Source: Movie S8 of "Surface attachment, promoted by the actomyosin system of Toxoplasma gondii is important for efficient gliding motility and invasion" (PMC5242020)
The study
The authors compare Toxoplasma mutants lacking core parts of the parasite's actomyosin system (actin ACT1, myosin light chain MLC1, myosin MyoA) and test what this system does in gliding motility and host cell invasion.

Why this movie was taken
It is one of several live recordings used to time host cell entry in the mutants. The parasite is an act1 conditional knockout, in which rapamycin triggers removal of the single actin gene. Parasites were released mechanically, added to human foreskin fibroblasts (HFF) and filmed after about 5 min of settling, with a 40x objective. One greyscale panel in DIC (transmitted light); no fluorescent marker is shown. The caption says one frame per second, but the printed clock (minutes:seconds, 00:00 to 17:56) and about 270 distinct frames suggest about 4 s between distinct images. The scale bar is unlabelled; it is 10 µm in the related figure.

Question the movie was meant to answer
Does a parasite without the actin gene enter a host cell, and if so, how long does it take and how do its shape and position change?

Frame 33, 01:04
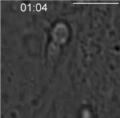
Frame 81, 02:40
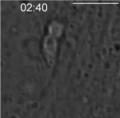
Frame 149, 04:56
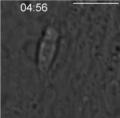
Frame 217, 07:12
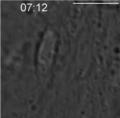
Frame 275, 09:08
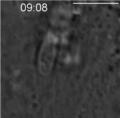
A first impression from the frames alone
The constriction disappears without consuming the rear lobe. Passage through a host-anchored junction should shorten the part behind the waist to nothing. From 03:04 to about 05:40 I read the rear-to-waist distance as staying near 3.3–3.6 µm (a rough contact-sheet reading, assuming a 10 µm bar; about 3 µm at its shortest). The notch moves forward with the rear by about 1 µm or a little more, then widens and fades. Entry therefore seems to end with the opening relaxing, or with host membrane rising over the rear, and not with the last third being pulled through. A third option is that the notch was partly a deformation of the parasite that recovered. This is a different end to entry from the classical one and could be specific to parasites short of actin.

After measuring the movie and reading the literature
Actin-less parasite's rear lobe does enter, slowly
In one slow entry by an actin-less parasite the waist fades early, but the parasite keeps moving and its rear reaches the place where the waist had been at roughly 11 to 12 minutes, so slow ordinary entry explains the movie better than a new way of finishing it, although the entry ring itself cannot be seen.

Toxoplasma enters by squeezing through a ring-shaped junction, and the part still outside should shrink to nothing. The reader proposed that in this actin knockout the waist vanished while the rear lobe kept its length. The decisive test, a labelled junction, cannot be run on this DIC movie.

The fading waist is real: sharp near 3:00, shallow by 5:00, unreadable after about 6-7 min. The constant lobe is not. Its length is 4.15 µm at frame 47, about 3.0-3.2 at frames 77-123 (a plateau, as the reader saw) and 2.2-2.6 at 139-171. The reader stopped before the end.

The notch's apparent forward travel, about 0.95 µm, equals the shift of a nearby host structure. A more distant host reference removes less of it, so that correction is uncertain. With either reference, or none, the rear keeps advancing and reaches the old notch position at frames 338-374, clock 11:14-12:26. Tracking without any guide agrees.

Three measurements weaken a simple reading. If the notch site is really 0.4 µm further forward, two of three references show no crossing by frame 400, although the rear travels further afterwards. From frame 217 to 334 the front moves 8 px and the rear 7 px: the body advances nearly rigidly, which fits passage past a fixed site but also displacement of a whole vacuole. And the notch is stationary in only one of three frames of reference.

Other evidence favours ordinary completion. The authors' Fig. 7d uses this parasite, has the junction arrow at the rear at 10:20 and 11:08, and says arrows run to closure; the slowest act1 point in Fig. 7e is near that time. Fig. 2 gives only bulk rates. In 3 of 3 other invasion movies the outside lobe shrinks away by eye: clearly measured in S7, weakly in S10, unmeasured in S9. S10, a slow mlc1 mutant, does so behind a shallow waist, so a faint waist does not mean passage has stopped.

The nearest paper I read, PMC6893294, reports act1 knockouts stalling up to 8 min, about when the nucleus reaches the junction, then resuming. Capping and membrane enclosure are also published. What is left is one unlabelled detail in one parasite: the waist fades about five minutes before the rear reaches its place. A ring that loosens in place, or late capping, is not excluded. The claim that the lobe is not consumed comes from ending the measurement too early and is not supported.

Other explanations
1. Opening relaxes at about 5-6 min and the last 2 µm is not drawn through a tight ring: about 12%. For: notch gone with about 2 µm outside; late advance is rigid. Against: the rear still reaches the site, and the authors follow a junction to 11:08.
2. Junction capping or host membrane rising over the rear: about 12%. For: capped and end-capped junctions are documented, most often in HFF, and ruffle-driven enclosure is documented for MyoA mutants. Against: in the ring frame the notch does not move; no ruffle is visible, though DIC could miss it.
3. Recovering deformation of the parasite, or its nucleus, as the whole explanation: about 4%; it may contribute.
4. Drift or focus artefact as the whole explanation: about 2%. Host patches shift by up to about 1 µm or more and account for much of the notch's apparent travel, but the rear gains on the site with or without correction.

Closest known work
Nearest: PMC6893294 (passages read). act1 cKO, mlc1 cKO and myoA KO begin entry normally, stall up to 8 min about when the nucleus reaches the junction, then resume; a legend notes no nuclear constriction when the junctional F-actin ring is absent. Same: stall and resumption in act1 cKO. Differs: labelled F-actin, junction and nucleus. Left as new here: only an unlabelled DIC detail, that the waist fades about 5 min before the rear reaches its site, in one parasite.
PMC3954763 (passages read): myoA KO enters stop-and-go, slowest almost 10 min. Different mutant.
PMC4316648 (passages read): static, capped and end-capped junctions with labelled RON2; capping most frequent in HFF. Covers the reader's alternative of a junction moving back over the body.
PMC5101828 (passages read): MyoA-deficient parasites enclosed by host ruffles. Covers the membrane alternative.
PMC7340009: search result only, not opened.

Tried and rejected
Automatic notch finding by body width jumped between edges, so notch positions are by-eye reads and the waist-width trend is not quoted. Box registration disagreed or failed in places, so patch tracking with three references was used; right-side match scores are poor after about f380. The first rear track was gated by my guide; an unguided rerun agreed. One script failed and was rerun. Gradient tracking of the rear worked in S7 (y 79 to 90 px, f36-f55) but not in S10; pixel counts were added later and S10's is weak. S9 was judged by eye. Gliding movies were not opened because they show no entry.

